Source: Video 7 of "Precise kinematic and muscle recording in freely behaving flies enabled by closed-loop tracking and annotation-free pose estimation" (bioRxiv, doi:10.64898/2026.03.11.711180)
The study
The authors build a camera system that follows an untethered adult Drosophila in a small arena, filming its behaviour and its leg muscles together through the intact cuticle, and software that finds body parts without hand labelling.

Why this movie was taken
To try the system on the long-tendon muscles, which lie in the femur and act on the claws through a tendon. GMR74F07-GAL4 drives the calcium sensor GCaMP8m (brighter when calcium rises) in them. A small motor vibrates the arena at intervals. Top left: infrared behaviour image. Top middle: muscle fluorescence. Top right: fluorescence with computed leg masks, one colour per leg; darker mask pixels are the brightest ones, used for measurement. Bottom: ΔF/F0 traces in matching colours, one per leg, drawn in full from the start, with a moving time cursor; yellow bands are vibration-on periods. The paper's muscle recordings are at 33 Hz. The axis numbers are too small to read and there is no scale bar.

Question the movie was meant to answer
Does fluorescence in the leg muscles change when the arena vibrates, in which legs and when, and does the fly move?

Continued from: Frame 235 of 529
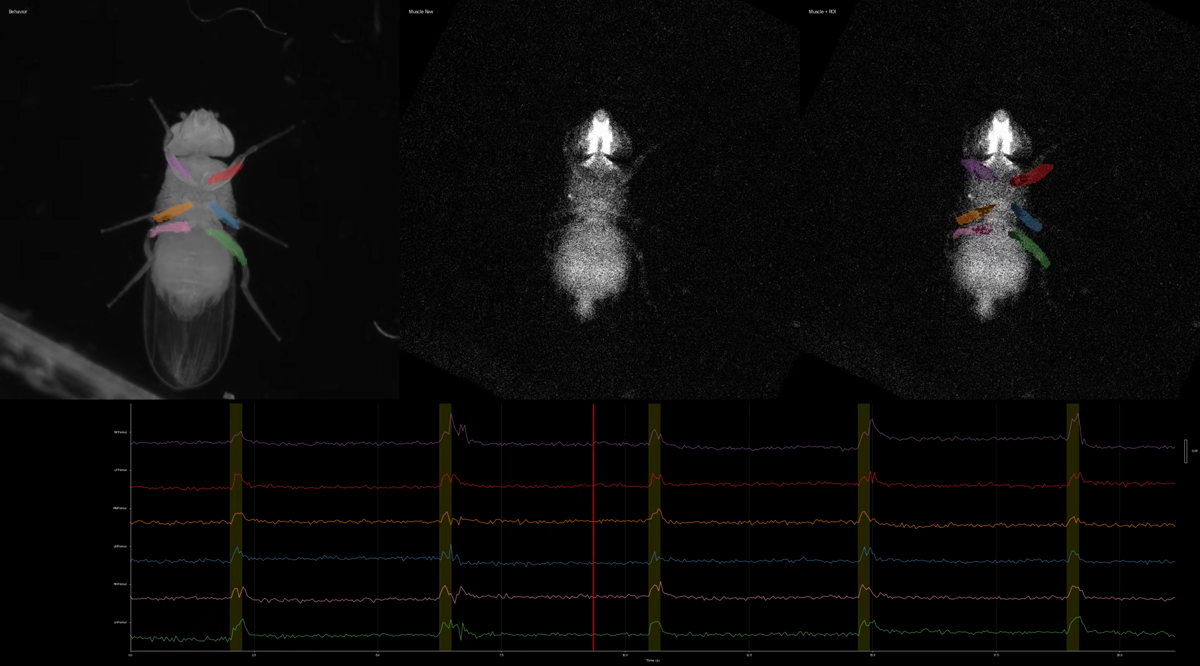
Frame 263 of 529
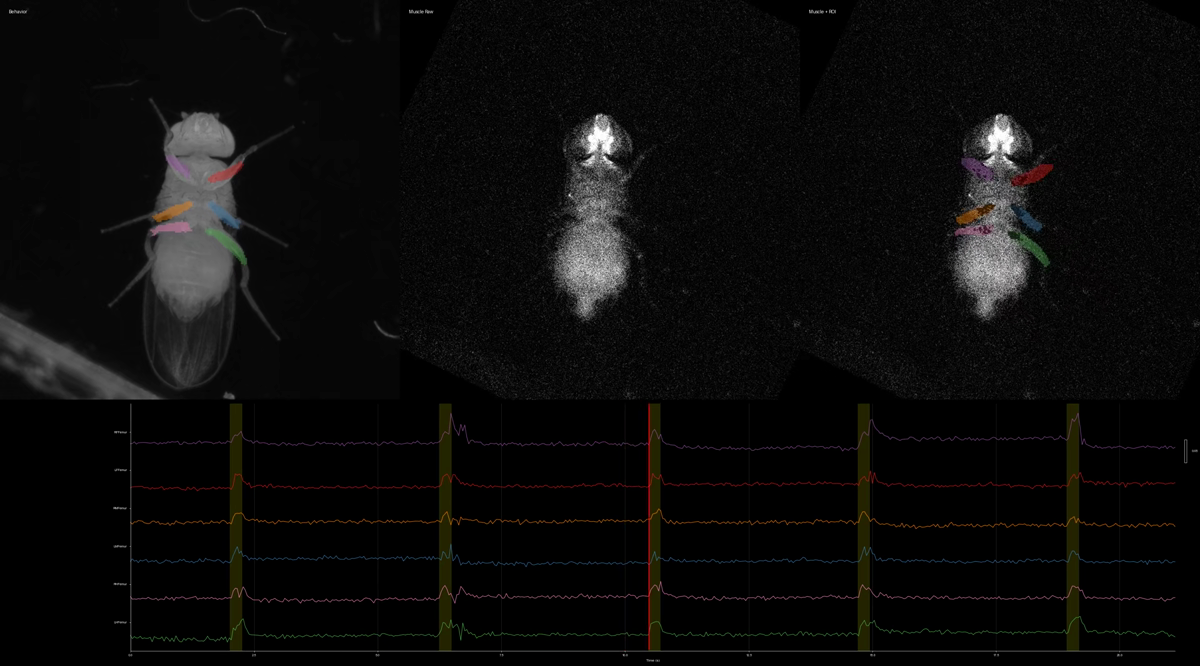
The fly keeps standing quietly, and the long-tendon muscles of all six legs remain near resting calcium up to the start of the third vibration. No foot changes position, the femora stay dim, and the traces only fluctuate around baseline. The late front- and hind-leg activity after the second vibration was therefore a limited episode of stance correction, with no spontaneous bursts afterward. The wider rear stance again persists without a resolvable phasic rise in calcium.

The proboscis completes its retraction within the first few frames, and the bright head structure shortens with it and stays short for the rest of the wait. The extension was thus a single brief movement. The flat leg traces suggest that it is uncoupled from claw pulling. The muscles enter the third stimulus from rest and from an unchanged posture.

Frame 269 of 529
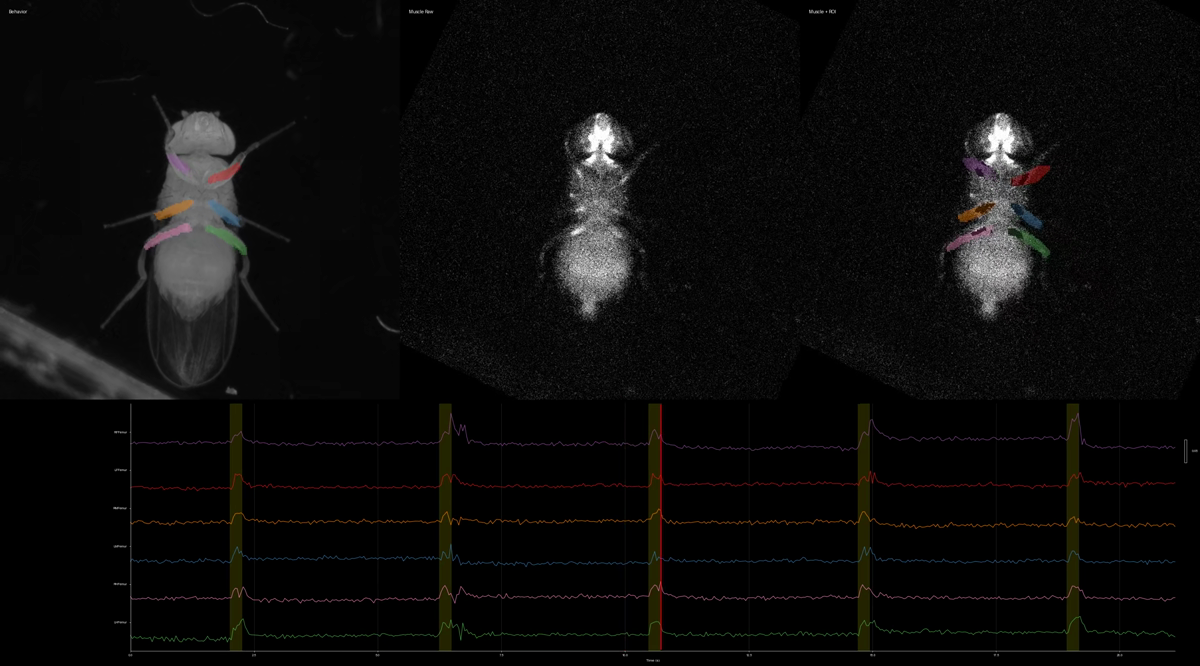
The third vibration again recruits the long-tendon muscles of all six legs from rest, so the response has not habituated away. GCaMP8m patches appear first at the bases of the hind femora, then in the front and middle femora, while every foot is still in place. That apparent order may only reflect which fibres are easiest to see, since all six traces rise nearly together.

The stance correction comes later. Near the end of the vibration the right hind femur swings backward, away from the middle femur, and the foot lands farther back, while the other feet stay essentially planted and the body shifts slightly rearward.

The right middle trace peaks as its hind neighbour swings. The right hind trace sags slightly before the step and then makes a second, higher peak, and the patch at that femur's base is brightest after landing, whereas the right front and left hind traces are past their peaks. A streak along the right hind tibia flashes at the step and fades over the following frames. Against the dark background there, displacement is a poor explanation, so claws probably regrip as the leg takes load, even if the femur's new position over the abdomen adds some signal to the trace. So far this adjustment involves only one leg, so bracing is shared but stepping is not.

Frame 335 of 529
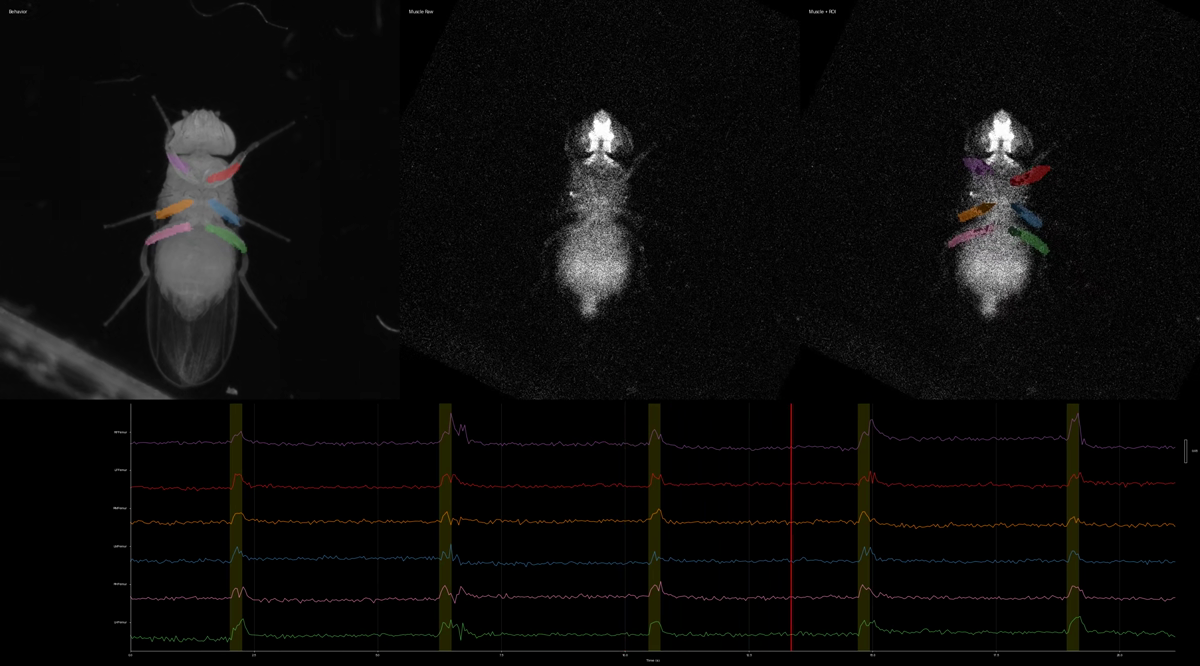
The long-tendon muscles of all six legs return to rest after the third vibration and stay there. The GCaMP8m patches at the femur bases, still bright on the right hind leg as the stimulus ended, are gone early in the wait, and the six traces then only fluctuate. Drive to the muscles has therefore probably dropped soon after the vibratory input, as before. The decay also includes the time needed for calcium to be cleared and for the sensor to dim.

The fly stands quietly, with no further step. The hind feet settle slightly inward, as they did after the first vibration, again without a calcium burst, so this relaxation needs no resolvable phasic claw pulling. Toward the end the proboscis begins to push forward a second time, again without any response in the leg traces. The right front trace rests slightly below its pre-stimulus level and the left middle slightly above. Opposite shifts this small fit changed femur position against the body glow at least as well as changed muscle tone.

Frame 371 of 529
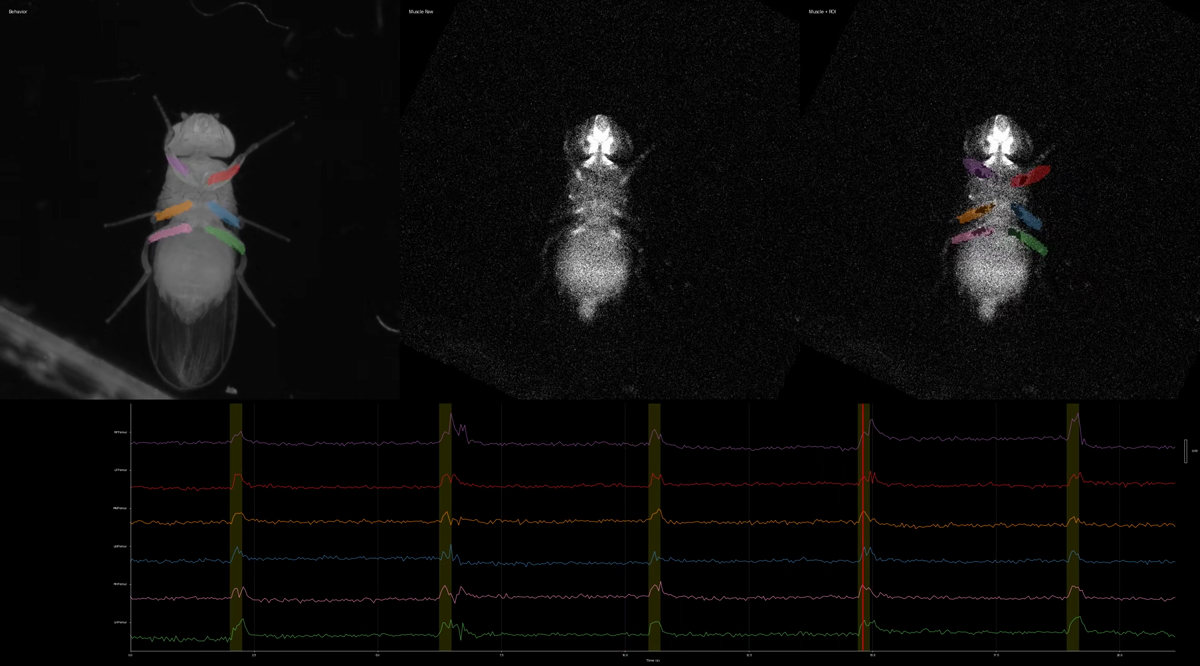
The fourth vibration recruits the long-tendon muscles of all six legs, after they stayed near resting calcium through the rest of the wait. GCaMP8m patches now stand out in paired positions near the body ends of the front, middle and hind femora. These were dim just before the stimulus, and all six traces have risen by the cursor. The abdomen does not brighten in step, so a general illumination change is again unlikely.

No foot has stepped, although the body may have shifted slightly rearward over the planted legs. Such a small shift does not readily explain bright patches appearing on both sides, so the early response still looks like active claw pulling, probably to brace.

During the wait, the proboscis completed a second, smaller extension and then drew back, well before the vibration. The leg traces stayed flat, again suggesting that this activity is separate from grip.

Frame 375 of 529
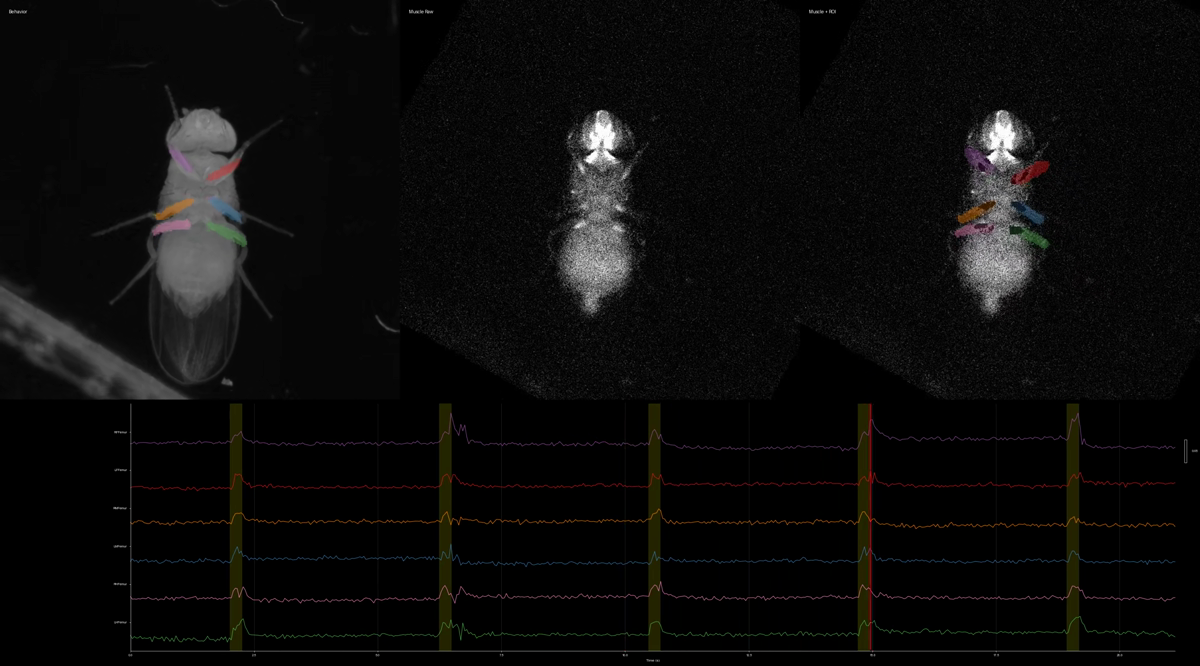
The fly again goes from bracing to correcting its stance as the fourth vibration ends. The right middle leg swings outward and backward at the very end of the interval, while the hind feet stay essentially planted. The same leg also stepped first, at about the same phase, in the second response. The body appears to draw slightly rearward, leaving the front legs stretched ahead of it.

The long-tendon muscles remain active: GCaMP8m patches persist at the hind femur bases and a streak marks the left front femur. The right middle trace is already falling around its step, which would fit claw release for the swing, though it could equally be ordinary decay.

The right front trace is near its peak as its femur tilts forward beside the bright head. Resistance to the backward shift may increase claw pulling there. However, the pre-drawn trace stays above its earlier baseline long afterward, so displacement probably adds signal. The early six-leg rise still preceded the step.

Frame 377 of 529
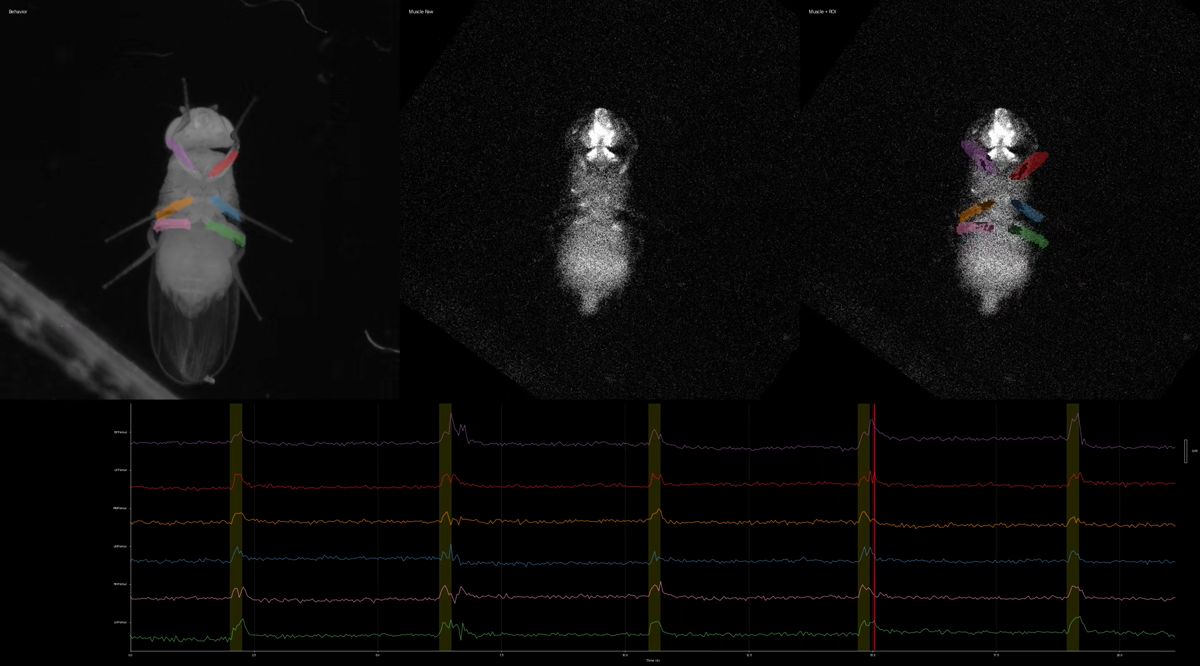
The fly keeps correcting its stance just after the fourth vibration ends, now with two legs at nearly the same time. The right middle leg finishes its backward step, while the left front leg swings forward and inward from its outstretched position. The other four feet stay planted as the body turns a few degrees toward its right side and shifts slightly rearward over them. Right middle and left front belong to the same tripod in normal fly walking, so shared walking circuits may coordinate them. The third member, the left hind leg, does not step, so this remains an adjustment rather than a stride.

The long-tendon muscles again follow the individual legs. The left front trace and femoral streak dip in the frame when that leg swings and recover in the next, once it is in its new place, which fits claws releasing and regripping, although the femur also moves closer to the bright head. The right hind patch fades, but the planted left hind leg keeps a bright patch and a trace as high as during the vibration. Drive has therefore probably ended in some legs and not in others, and the planted left hind leg may be carrying more of the hold.

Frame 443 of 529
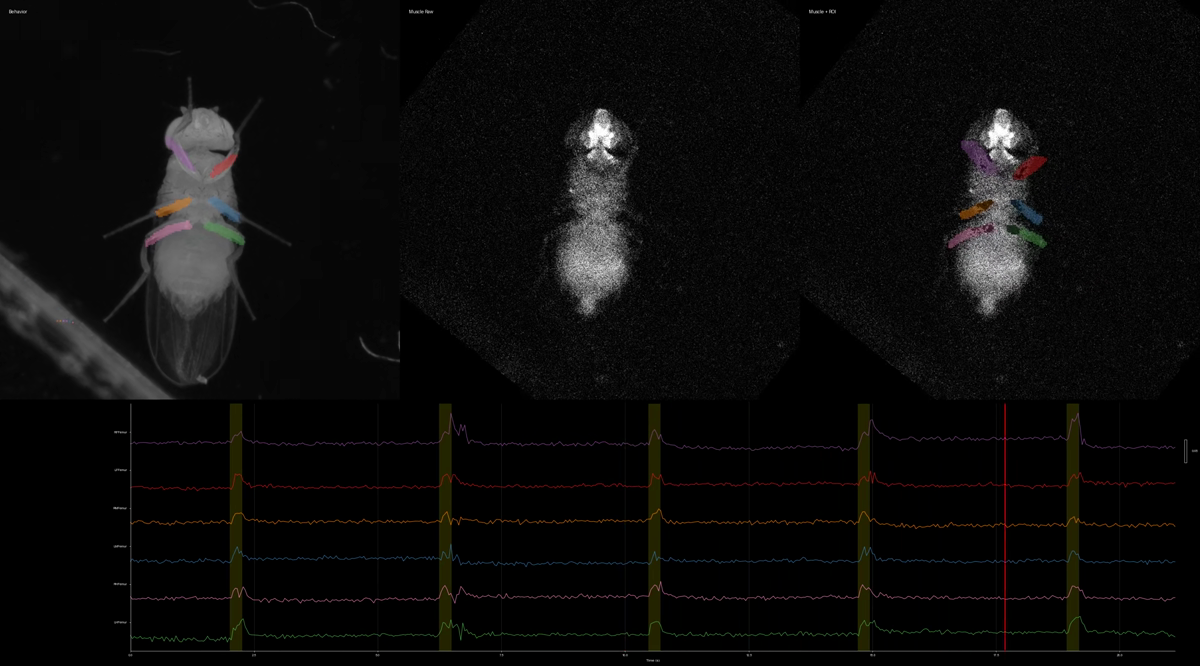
The fly completes its stance correction and then stands quietly again. Early in the interval the right hind leg steps: its femur swings backward away from the middle femur and the foot lands farther back, while the other feet stay nearly in place. The right middle leg therefore steps before the right hind leg, as after the second vibration, so the fly again widens its rear support with separate steps.

The long-tendon muscles mostly return to rest. The right hind trace makes a small bump just after that step, together with a short flash along the right hind tibia, which lies clear of the body glow, so claw regripping is the likelier cause. The hind femoral GCaMP8m patches then disappear and the traces flatten.

The right front trace falls by most of its peak over about ten frames while its femur hardly moves, so much of that peak was probably calcium. It decays only to a raised plateau, however, while the right middle settles slightly below its earlier level. With both legs motionless in new positions, these lasting opposite offsets fit altered overlap with body glow better than tonic changes in grip, though the latter are not excluded.

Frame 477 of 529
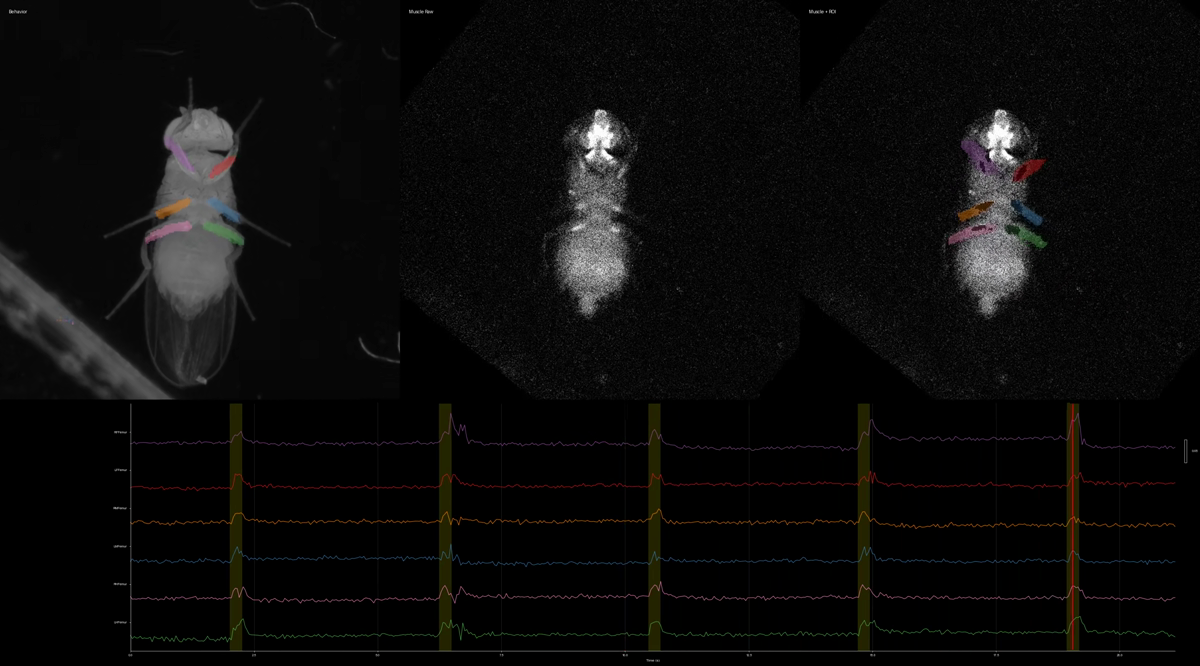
The fifth vibration recruits the long-tendon muscles of all six legs once more, after they stayed near resting calcium through the rest of the wait. GCaMP8m patches now stand out in pairs near the body ends of the middle and hind femora, with signal along the front femora as well, and all six traces have risen by the cursor. Every foot is still where it was, and the abdomen does not brighten in step. As before, this fits active claw pulling to brace, rather than stepping or a general illumination change. The early response has therefore survived all five exposures without evident habituation.

During the wait, the right front trace kept its raised plateau while that leg stayed motionless beside the head, consistent with the overlap explanation. On top of that plateau the trace has now climbed steeply, to most of its coming peak, and the leg has still not moved. Overlap may set the level it starts from, but the rise itself looks like muscle calcium.

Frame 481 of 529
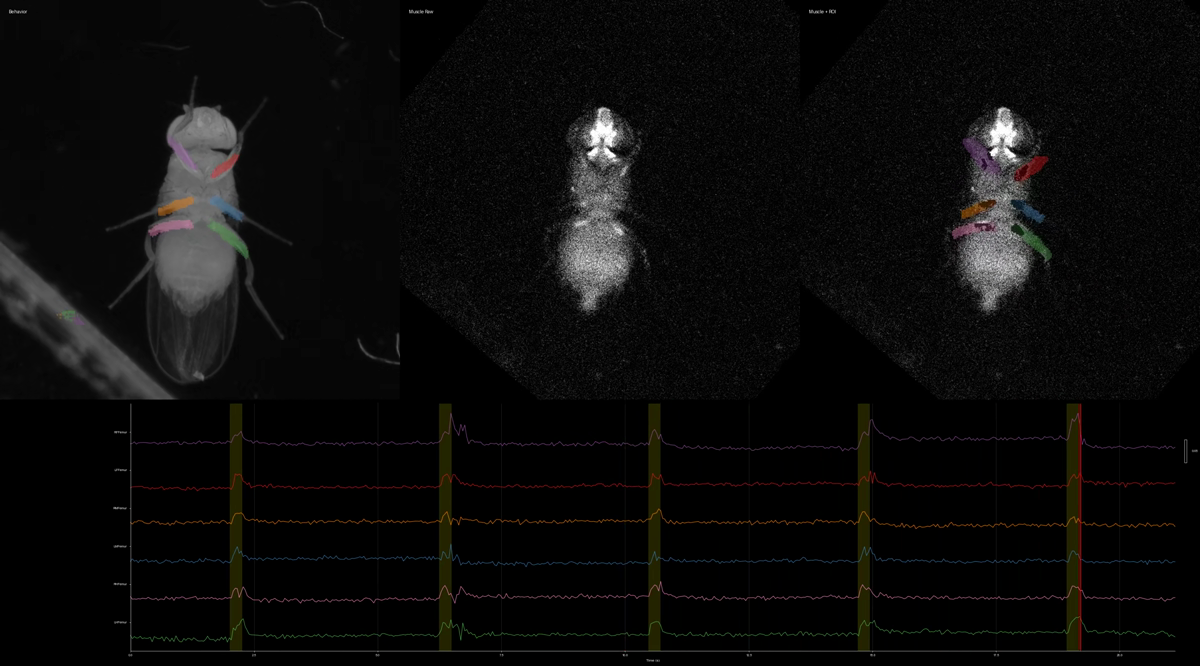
The fly moves from bracing to stance correction during the fifth vibration, and this time the left hind leg leads. It swings outward and backward very quickly, soon after the early calcium rise, and stays there as vibration ends; the other feet remain essentially planted while the body turns slightly.

The long-tendon muscles keep responding through the step. The GCaMP8m patch at the left hind femur's base persists after landing, and that leg's trace forms one broad peak without a clear dip. Claw release may be too brief to resolve beneath a still rising calcium signal, so the release-and-regrip sequence is not a consistent signature. The left hind leg's first step also came during the rise and also lacked a clear dip. The middle femoral patches fade, suggesting that drive to those muscles is declining first.

The right front trace reaches its high peak without a visible step or large femur shift, and by the end has already dropped by nearly half of its rise above the plateau, with the foot still planted in front of the head and the femoral streak gone. Both the peak and its fall are therefore better explained by claw pulling and its release than by displacement.

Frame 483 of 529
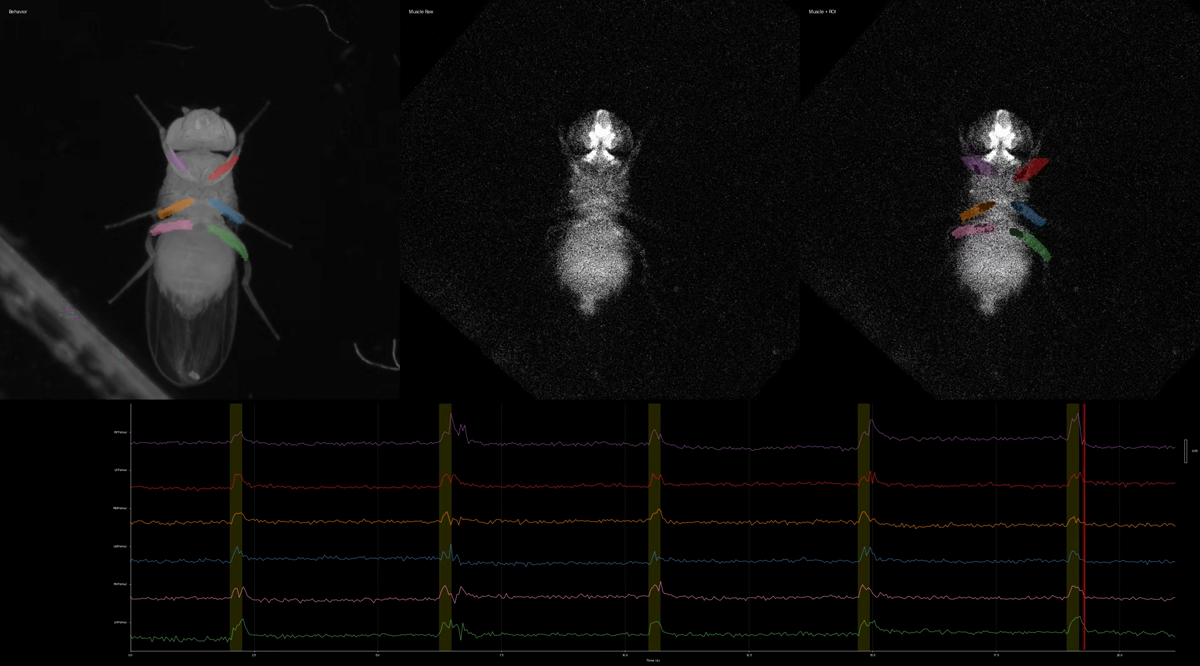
The fly ends its fifth response by freeing the stretched right front leg, and the long-tendon muscles relax just after. That leg swings outward from in front of the head within a single frame, soon after vibration stops, into a spread posture mirroring the left front leg. The other five feet stay essentially planted, so this is stance correction, as after the second vibration.

The right front trace drops below its long plateau as the femur leaves the head. This supports the earlier view that the plateau came mainly from overlap with head glow. The fall had begun one frame before the swing, however, as it also did after the second vibration, so the claws probably let go first and only the later part of the drop reflects displacement.

The hind legs give the cleaner reading: GCaMP8m patches at both femur bases outlast the front-leg swing, then fade while those feet stay still, and the left front streak also dims. Grip drive has therefore probably fallen in planted legs too, with the lag including calcium clearance and sensor decay.

